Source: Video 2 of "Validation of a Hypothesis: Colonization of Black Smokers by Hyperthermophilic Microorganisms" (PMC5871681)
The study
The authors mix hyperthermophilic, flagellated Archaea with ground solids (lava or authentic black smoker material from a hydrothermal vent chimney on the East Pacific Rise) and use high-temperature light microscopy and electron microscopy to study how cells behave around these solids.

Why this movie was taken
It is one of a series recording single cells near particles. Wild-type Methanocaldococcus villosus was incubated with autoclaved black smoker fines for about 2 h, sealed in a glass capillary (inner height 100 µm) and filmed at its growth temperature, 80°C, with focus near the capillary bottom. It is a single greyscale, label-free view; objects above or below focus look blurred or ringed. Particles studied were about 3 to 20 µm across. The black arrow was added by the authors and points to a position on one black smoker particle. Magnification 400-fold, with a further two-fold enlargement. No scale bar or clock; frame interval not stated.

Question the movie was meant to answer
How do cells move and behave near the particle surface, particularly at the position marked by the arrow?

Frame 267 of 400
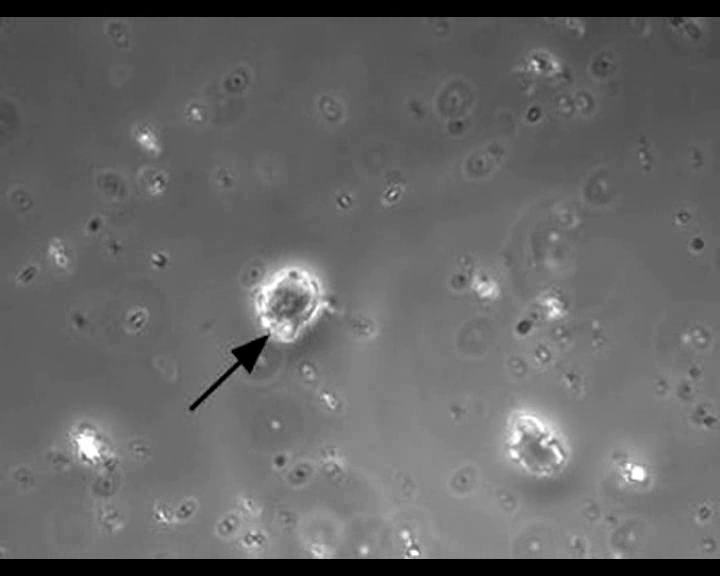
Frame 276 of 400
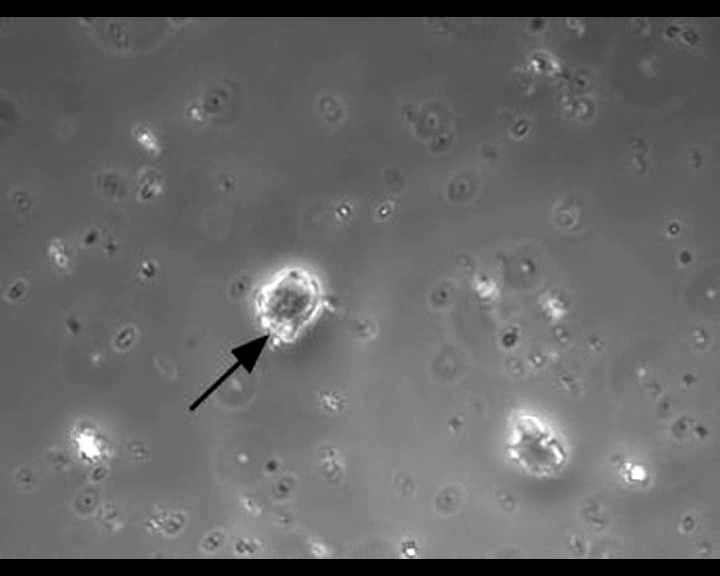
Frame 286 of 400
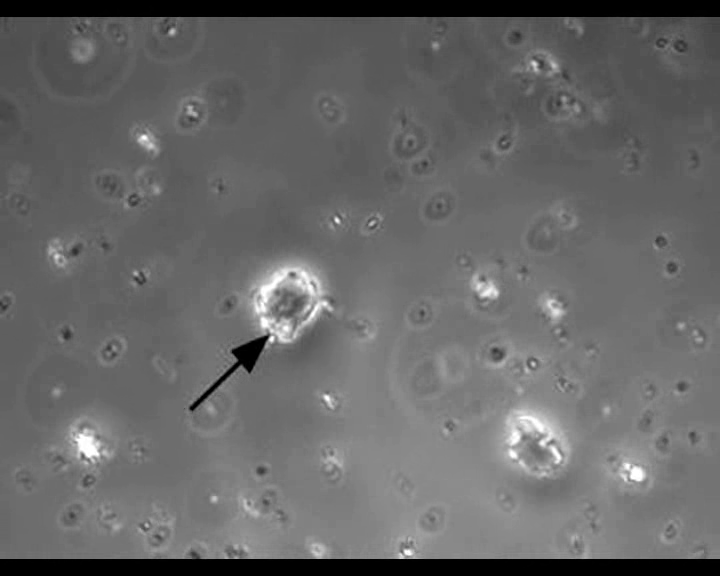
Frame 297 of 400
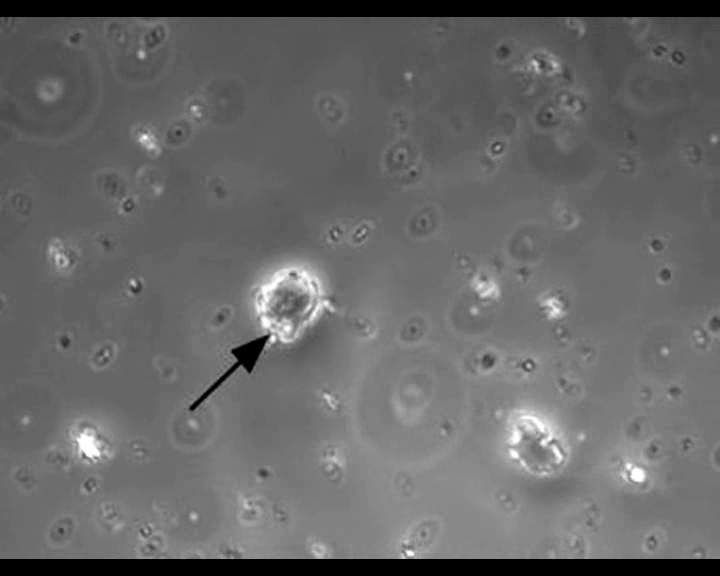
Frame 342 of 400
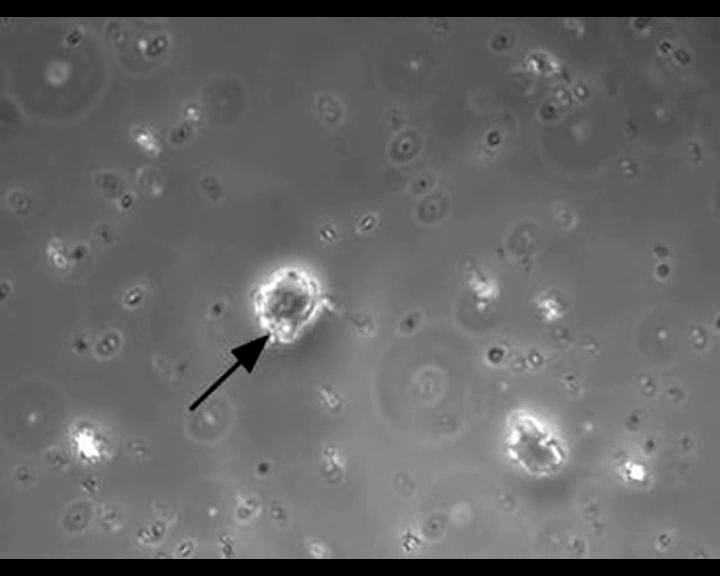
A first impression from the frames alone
A swimming cell zigzags to the mineral, arrests and stays put while free bodies move both ways. Frames: a compact oval curves beneath the grain with repeated turns toward and away from it, across the shared drift. It reaches the rim at about 275-277 and then hardly shifts to frame 400. A passive body that had been lost in the same rim is carried away by the outward flow over the same period, so it acts as a partial control at almost the same place. Established: archaella of this species serve in both swimming and adhesion. Inference: archaella hold the cell. The very small residual movement suggests several attachment points or direct contact, not one long tether. This is probably the event the arrow marks, so the new part is the quality of the arrest and the nearby control.

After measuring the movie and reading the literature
A microbe circles a mineral grain, then sticks
One heat-loving microbe took a winding path beside a black smoker grain and stopped dead at the arrowed spot, and it had probably passed over the grain's edge twice before, although the authors show this movie as binding without scanning.

What could not be tested comes first. No control without archaella, no dead cells, no electron microscopy of this grain and no height calibration are available, so what holds the cell is unknown. Everything below concerns one binding cell in one movie.

The first reader's event is real. A compact oval cell runs beneath the arrowed grain with repeated turns and reaches the rim at frames 275-276, where a bright spot appears that was not there before. Over frames 255-276 it covers 215 px for 81 px net, several times faster per frame than reliably tracked slow bodies. From 281 to 400 the spot shares the grain's vibration, with residual motion of about 0.25 px, or 0.19/0.17 px after removing a slow creep of under 1 px. That is close to, but slightly above, most grain points; a cruder method puts it at two to three times grain noise. In Movie 3, one cell of the same species that later detaches wobbles about 1.5 px, four to five times more overall but only about twice as much per frame pair in x, and scale may differ. The arrest is therefore tight, not absolute.

The explanation is partly supported. Active arrival and firm attachment are well supported. Archaella are background knowledge; several anchors, one short tether, direct contact or wedging would look alike. The passive body is a poor control: it lies at another height and its drift reverses.

The arrest is not new: the legend says that the arrow marks the adhesion point, and the paper proposes zigzag seeking followed by flagellar adhesion.

The history is less expected. The paper offers this movie as an example of rare (<3%) binding 'without the scanning motion'. Background-subtracted frames and a rim kymograph show a body arriving at the upper right at about 150-156, passing over the top, moving off, returning, passing back at 217-231, hovering at the right and curving below to bind. From 236 this is almost surely one cell. Earlier identity is inferred through two stretches hidden by the grain's halo, and the passes may lie above the surface. The authors may mean by scanning only the trembling at 1-3 um, so their label may be narrow rather than wrong.

Overall this is a reported adhesion event, now measured, plus a modest mismatch with the text that cites it. The test is to track binding cells backwards, blind to outcome, in calibrated three-dimensional recordings, and compare with cells that pass without binding.

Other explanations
1) Mineral glint or focus effect: the intensity steps as the cell arrives while mean grain brightness is nearly flat; about 2%. 2) Non-adherent cell wedged in a crevice or slack fluid: residual motion is near grain noise, and an out-of-focus body nearby moved about 93 px net, but at another height, so this is not excluded; about 5%. 3) Passive drift to the rim: about 10 px/frame with reversals against about 2-3 px/frame; about 2%. 4) Cell left and a remnant stayed: no body seen leaving and the spot is tracked in every frame 281-400; about 2%. 5) Truly direct binding, with frames 150-235 being another cell or chance passes in projection: about 20%. 6) The authors use 'scanning' narrowly for trembling at 1-3 um, so label and track do not conflict: about 50%, compatible with the best explanation.

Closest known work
Nearest opened: PMC5871681 (source). Same event and arrow; left as new are only the track, the jitter measure and the apparent mismatch with 'without the scanning motion'. PMC5491521 (opened, passages): confined vibration of adhering bacteria explained by multiple reversible tethers; same kind of reasoning, but bacterial cocci on glass at a resolution this movie lacks. PMC12423643 (opened, passages): 3D tracks and surface dwell times of four bacteria and two halophilic archaea; differs in species, temperature and flat wall. Search results only, not opened: PMC3709152 (M. villosus heavily flagellated, adheres to abiotic surfaces, 1-2 um), PMC4263178 (P. furiosus flagella in swimming and adhesion), PMC11178785 (Sulfolobus twitching). Herzog and Wirth 2012 and Bellack et al. 2011, cited by the source for zigzag seeking and flagellar adhesion, were not opened.

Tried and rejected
The passive body as a same-place control: rejected. Its bright centre and wide ring put it at another height; it was beside the arrow tip at about 114-210, faded at the rim, re-emerged at about 261 (identity inferred) and moved about 93 px; its drift reverses. Automatic following of it at 120-199 jumped to the grain, and the trackers 'bright low' and 'dark2 lower' also appear to have jumped; all discarded. The maximum over all angles in the kymograph switched between bodies and was not used as a track. Phase correlation underestimated grain vibration, so gradient template tracking was used for jitter; the Movie 3 comparison still uses phase correlation for both grains. One script gave no output and was rerun. No speeds in um/s: no scale or clock.

